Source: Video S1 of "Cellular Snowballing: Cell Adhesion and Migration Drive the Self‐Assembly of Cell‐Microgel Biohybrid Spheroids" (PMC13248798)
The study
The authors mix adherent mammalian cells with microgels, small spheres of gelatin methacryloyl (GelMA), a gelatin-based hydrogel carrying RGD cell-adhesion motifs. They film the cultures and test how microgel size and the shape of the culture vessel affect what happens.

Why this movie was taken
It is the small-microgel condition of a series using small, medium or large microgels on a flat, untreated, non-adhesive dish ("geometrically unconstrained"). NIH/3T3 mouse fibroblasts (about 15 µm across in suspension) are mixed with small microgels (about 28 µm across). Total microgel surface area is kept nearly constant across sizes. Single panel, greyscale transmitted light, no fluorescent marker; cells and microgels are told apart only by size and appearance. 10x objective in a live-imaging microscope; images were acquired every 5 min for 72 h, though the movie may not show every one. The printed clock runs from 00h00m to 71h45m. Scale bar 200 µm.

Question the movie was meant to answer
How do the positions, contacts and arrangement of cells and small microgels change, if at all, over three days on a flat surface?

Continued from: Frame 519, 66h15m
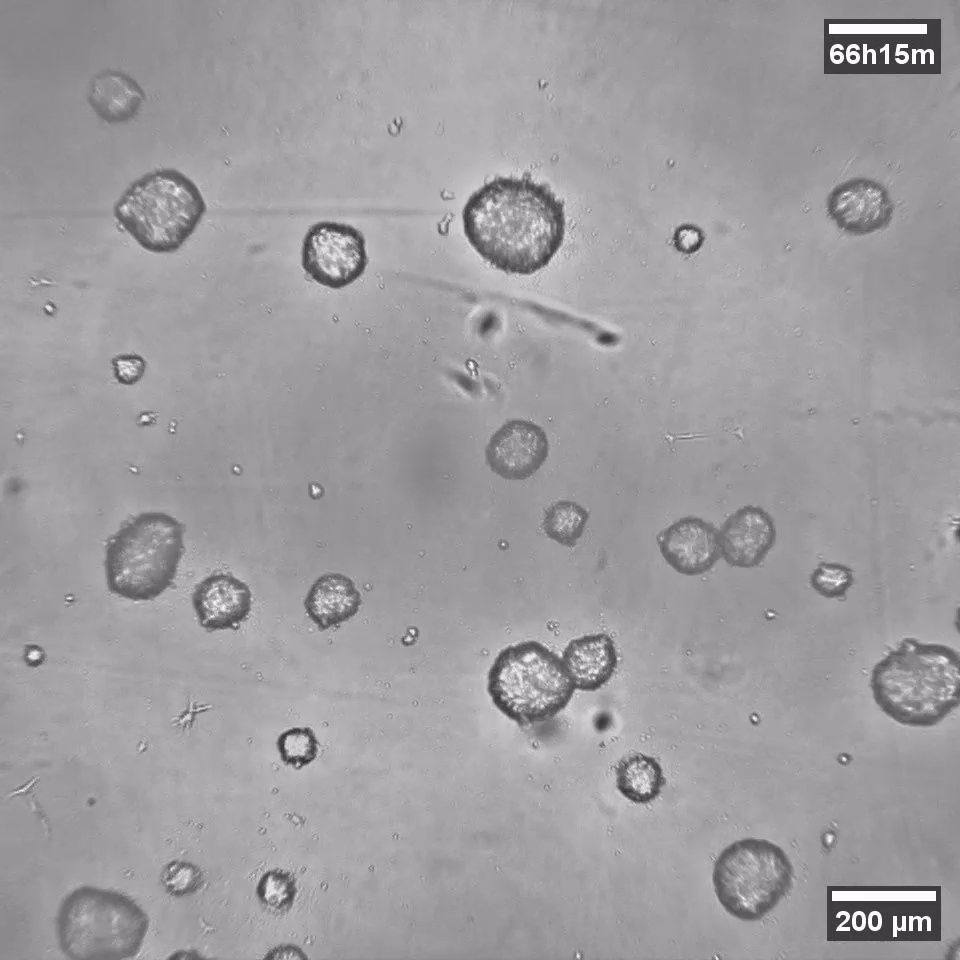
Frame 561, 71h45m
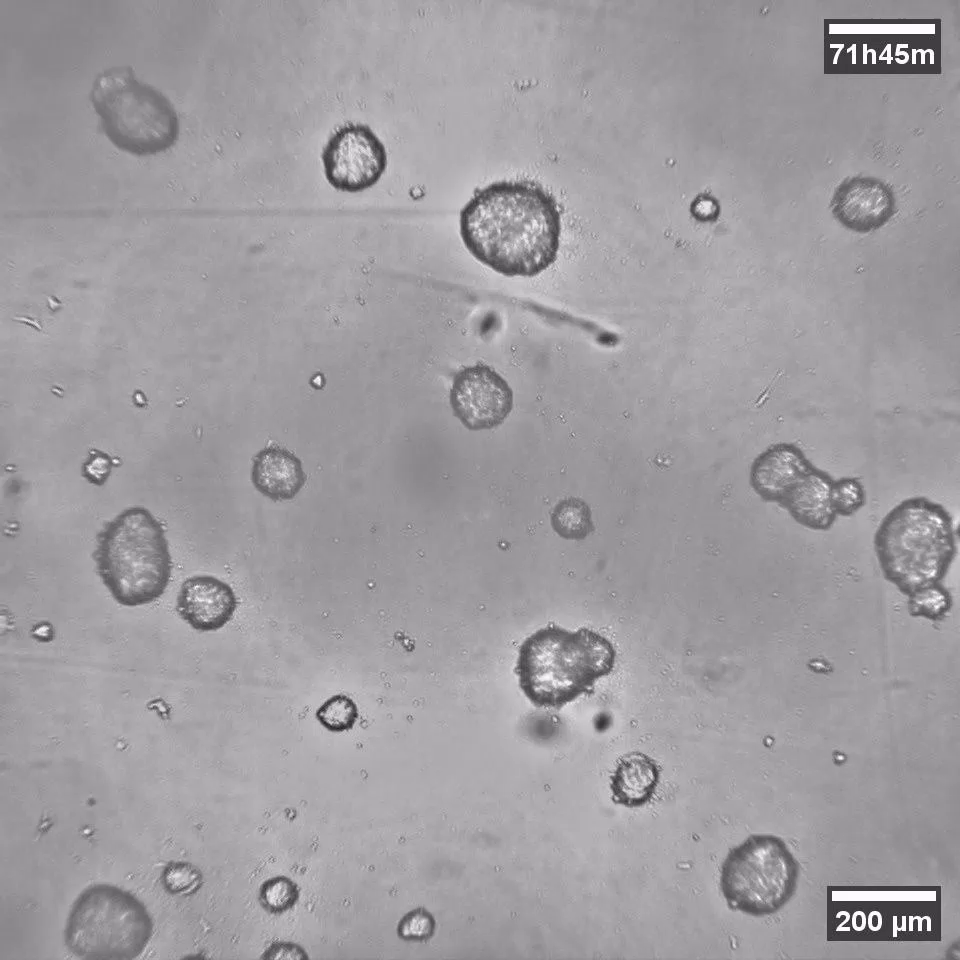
The microtissues end the movie still fusing, and the newest contacts prove adhesive. The pair right of centre that was too new to judge at 66h15m swings through about a quarter-turn by 67h10m without separating. It captures a small third cluster by about 69h00m and ends as a three-lobed chain. The pair near the bottom fills its sharp cleft, leaving the smaller aggregate as a broad knob, as expected if tension pulls cells and microgels across the joint.

An upper-left aggregate moves abruptly, about 80 µm between 66h15m and 66h25m, and touches a small, nearly still neighbour by 66h35m; no tether is visible, so whether cells pulled it or released it is unknown. It is an oval with a knob at the end. A large aggregate at the right edge gains a pinched partner by 66h50m and carries it along, so joined tissues stay mobile. Yet the close lower-left neighbours never join.

Over three days, scattered cells and small microgels have organised into separate, mostly rounded microtissues, with no single mass, probably because encounters on an open dish depend on chance.

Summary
Fibroblasts and small microgels assemble themselves into microtissues through capture, contraction and fusion. At 00h00m both are scattered and the cells are round. By 02h25m they form loose islands, and by 06h20m denser aggregates with firmer edges, probably held by integrin–RGD and cadherin contacts and tightened by actomyosin. Small beads are probably carried along and repacked.

From about 07h the aggregates behave like viscous drops: they touch, form necks, fill their clefts and round up, small ones generally faster. Two routes supply partners. Protruding cells bridge gaps and probably pull, as in the strand drawn in by 16h35m, the spanning processes before contact at 20h45m, and small tissues that jump to a spread cell or onto a partner (38h55m–39h05m, 41h40m–42h05m, 47h00m–47h20m). Whole aggregates also travel without visible tethers. Their directions are unrelated and cell-free microgels in the same study stay put, so a shared current is unlikely; surface cells probably crawl or roll them. Some contacts fail and the bodies part.

Later fusions continue slowly: the central pair takes about eleven hours to close its notch (48h05m) and is round by 50h50m. At 71h45m, separate, mostly rounded microtissues remain, a few still fusing.

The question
The movie answers this clearly for overall arrangement and partly for internal organisation. A dispersed mixture (00h00m) becomes many separate aggregates (about 80 larger than roughly 50 µm in the field at 12h20m), then fewer, rounder ones (28h50m, 43h10m), and ends as about 30 scattered microtissues rather than one mass or a sheet (71h45m). Contacts change from chance neighbours to lasting joints that usually relax, although fusion is unfinished at the end.

The study's controls show what each part adds. Microgels without cells, of medium size, shift by about 2 µm at most in three days, so cells drive the assembly. Cells without microgels spread into flat networks by about 12h and make only a few compact bodies by 50h50m, so the microgels, or the denser mixture, favour early compact tissue.

Aggregates move in and out of the field, so the falling count is not a measure of fusion alone. Without labels, microgels cannot be followed inside compact aggregates, and some clumps may contain only cells. Integrins, cadherins and forces remain inferred, and this movie alone cannot show the effect of microgel size.

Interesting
Closeness does not guarantee fusion. Aggregates meet or nearly meet and part (26h15m, 53h45m), while others hold. Surface cells may need time or protrusions to build junctions. The separations are clear, but true contact and cause are uncertain. Labelled cadherin and actin, with timed contact between aggregates, would test this.

Elongated, branched cells appear on a supposedly non-adhesive dish, as they do in the cells-only control, and aggregates jump toward them (30h50m–31h05m, 38h55m–39h05m, 41h40m–42h05m). Cells may bind adsorbed serum proteins or matrix they deposit, then act as anchors for traction. I am confident of the spreading and fairly confident of the pulling, less of how untethered aggregates move. Fibronectin staining, a better-passivated dish and blebbistatin would help.

Fusion may slow with age. Three pairs of similar size, each partner roughly 90–120 µm, become compact in about two hours (from 17h30m), four hours (from 28h50m) and eleven hours (from 37h05m). Older, matrix-rich mesenchymal spheroids also fuse more slowly (PMC7387529), so matrix deposition or stiffening could explain this. Three pairs are few, their composition is unknown, and the last one took in a third cluster, so confidence is moderate. Fusing size-matched aggregates of different ages, with collagen staining and stiffness measurements, would test it.

